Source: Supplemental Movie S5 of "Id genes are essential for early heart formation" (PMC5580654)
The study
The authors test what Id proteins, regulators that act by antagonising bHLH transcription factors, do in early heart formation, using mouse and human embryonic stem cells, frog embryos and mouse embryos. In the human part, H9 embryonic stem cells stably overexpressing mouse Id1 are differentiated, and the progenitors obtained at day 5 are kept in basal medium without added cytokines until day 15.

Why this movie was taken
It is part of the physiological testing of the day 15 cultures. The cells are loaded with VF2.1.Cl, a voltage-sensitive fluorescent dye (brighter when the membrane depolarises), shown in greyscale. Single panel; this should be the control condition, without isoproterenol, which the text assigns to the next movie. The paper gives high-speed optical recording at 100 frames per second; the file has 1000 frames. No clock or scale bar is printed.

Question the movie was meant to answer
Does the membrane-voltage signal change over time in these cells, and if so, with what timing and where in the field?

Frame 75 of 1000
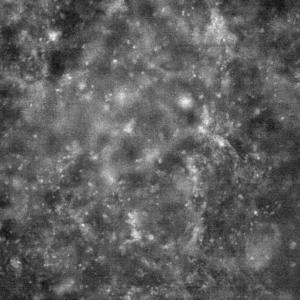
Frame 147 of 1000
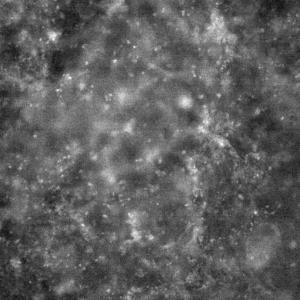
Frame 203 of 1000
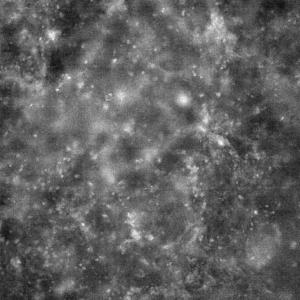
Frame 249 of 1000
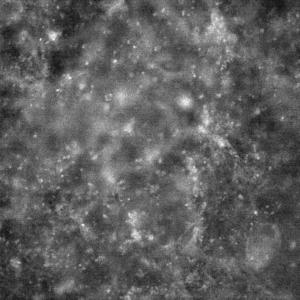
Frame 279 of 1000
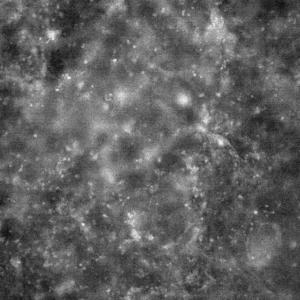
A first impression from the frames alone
The looped contraction path may be a tug-of-war between early- and late-excited muscle, which would explain the late leftward pull. In frames 115, 343 and 713 (1 to 3 file frames after half-rise) the round body sits above and to the right of its rest position. About 9 to 15 frames after half-rise (203, 279, 428, 571, 799, 941) it sits above or near its rest height but to the left, and then it returns. The notes found it puzzling that the leftward pull comes about 12 frames after the rightward one, when the wave crosses in only about 4. The delay may not be a puzzle. If muscle on the two sides shortens with the same time course but offset by conduction, their net pull is a difference of two delayed transients. That difference points toward the early side while tension rises and toward the late side while tension falls. The gap between the two pulls would then reflect twitch duration, not conduction time. Displacement along the wave axis would report the rate of change of tension, and displacement across it tension itself. The loop is seen; the tug-of-war is my inference.

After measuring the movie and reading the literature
Heart sheet pulled upstream first, then elsewhere
In sheets of heart cells grown from human stem cells, each beat first pulls the tissue back toward where the electrical wave came from (3 of 3 mapped fields) and then in a different direction, so a tracked spot traces a loop; what sets the second direction is not settled.

Heart cells in a sheet hold on to one another, so a cell that has not fired can be dragged by one that has. Does the looped path of a bright body in movie S5 record such a contest? The decisive tests, pacing one field from both sides and measuring force, cannot be run on these files, so the cause stays inferred.

The loop is real. In 13 of 13 beats the body jumps about 1.1 px right and 2.6 px up, swings 1.0 px left while still 1.6 px above rest, and returns. Much of the sheet does likewise, though some points loop the other way. Still images given only the measured brightening barely appear to move, and the unstained movie S3 also reverses direction within each beat.

The first half of the proposal holds. The S5 wave enters from the upper right. The early pull points back at the wave's source in 3 of 3 mapped fields, within 5, 4 and 13 degrees, although the waves come from different sides. S6 resembles the reversal the reader asked for, but it is another field under isoproterenol.

The precise form fails. Equal, delayed twitches would make along-wave motion a derivative that cancels over the beat. In S5 it sums to -10.3 against +0.4, and the late pull lies 86 degrees from the late-excited side. In S6 there is almost no across-wave motion to serve as 'tension'. The body itself and S4 fit the derivative better (r 0.84 and 0.81).

Could the late pull point to cells that recover last? Whole-field directions lean that way in both fields that can tell: S5 (38 against 86 degrees) and S4 (2 against 35). S6 cannot tell. The stricter local test agrees in only one of three fields, S5. S5's late direction is also just outside the error of its recovery direction, and S4 shows calcium, not voltage. I first thought that the angle between excitation and recovery sets how open the loop is. Field averages suggested so, but single points in S6 loop as openly as in S5, so I withdraw it. Uneven attachment or fibre direction may set the late direction instead; neither was imaged.

The text passages and Figure 3 do not report the motion. The nearest work opened shows that sheet motion depends on pacing site and relaxation order; early-activated ventricular walls also rebound. What is left as new is modest: a repeatable loop whose first leg points to the wave's source. Pacing from opposite sides with voltage mapping would test the rest.

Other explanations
1. The finding's exact form (equal twitches offset by conduction; along-wave = derivative of tension, across-wave = tension). For: body r 0.84, R2 0.53; S4 field median r 0.81, R2 0.61; S6 along-wave motion is biphasic, -8.8 and +6.1, and its late pull does go to the late-excited side. Against: in S5 a derivative should cancel over the beat but sums to -10.3 and +0.4, median R2 over 158 points 0.12, and the late pull is 86 deg off the late-excited side; in S6 R2 is 0.10 and across-wave motion, the supposed tension, is about 0.1 px. Likelihood 0.07.
2. Fixed tissue structure (uneven attachment, fibre direction, non-muscle patches) sets the late direction and the loop. For: two modes carry 71% and 24% of S5 motion; opposite-sense loops; local recovery test fails in 2 of 3 fields. Against: it does not predict a source-directed first pull in 3 of 3 fields. Structure was not imaged. Likelihood 0.25 as main cause; as a contributor, likely.
3. Brightness change faking motion. Against: gain-only controls and S3 without dye, where early and late vectors oppose (median cosine -0.81). Likelihood <0.02.
4. Focus or out-of-plane motion. Not excluded for the round body; does not explain source-directed motion across a field. Likelihood 0.05.

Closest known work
PMC7511828 (passages opened) is nearest: motion vectors with field potentials in hiPSC-cardiomyocyte sheets; contraction and relaxation directions depend on the paced site, relaxation order can differ from excitation order, and the centre may be passively stretched. Same: excitation and relaxation order shape motion. Left as new: a point's looped path, an optical voltage map in the same movie, and the first pull toward the wave source in 3 of 3 fields.
PMC10716988 (passages opened): early shortening then rebound stretch of early-activated ventricular wall, with a two-compartment model; same principle, whole ventricle.
PMC13628578 (passages opened): hiPSC-CM chips with travelling waves and spring-coupled cells; no loop or reversal in the passages read.
PMC10952556, PMC7264405: search entries only.

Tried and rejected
Derivative relation for the body, field median, 158 points and all axis pairs (best R2 0.50). One voltage-gradient kernel. Gain artefact. Whole-field simultaneous jerk: rejected in S5, where displacement half-rise follows local excitation, slope 0.76, r 0.92. Loop openness as a measure of the excitation-recovery angle: withdrawn. The field-median path is open in S5 and S4 and nearly closed in S6 (area/span2 0.21, 0.17, 0.03), but single points in S6 are as open as in S5 (median 0.11 vs 0.12; S4 0.20). Motion correction as the source of the recovery directions: rejected, they change by only 1-3 deg without it. Time scale is inferred: 10 ms per file frame gives 80 beats/min, near the Fig. 3K control. Late windows were chosen near each late displacement peak.

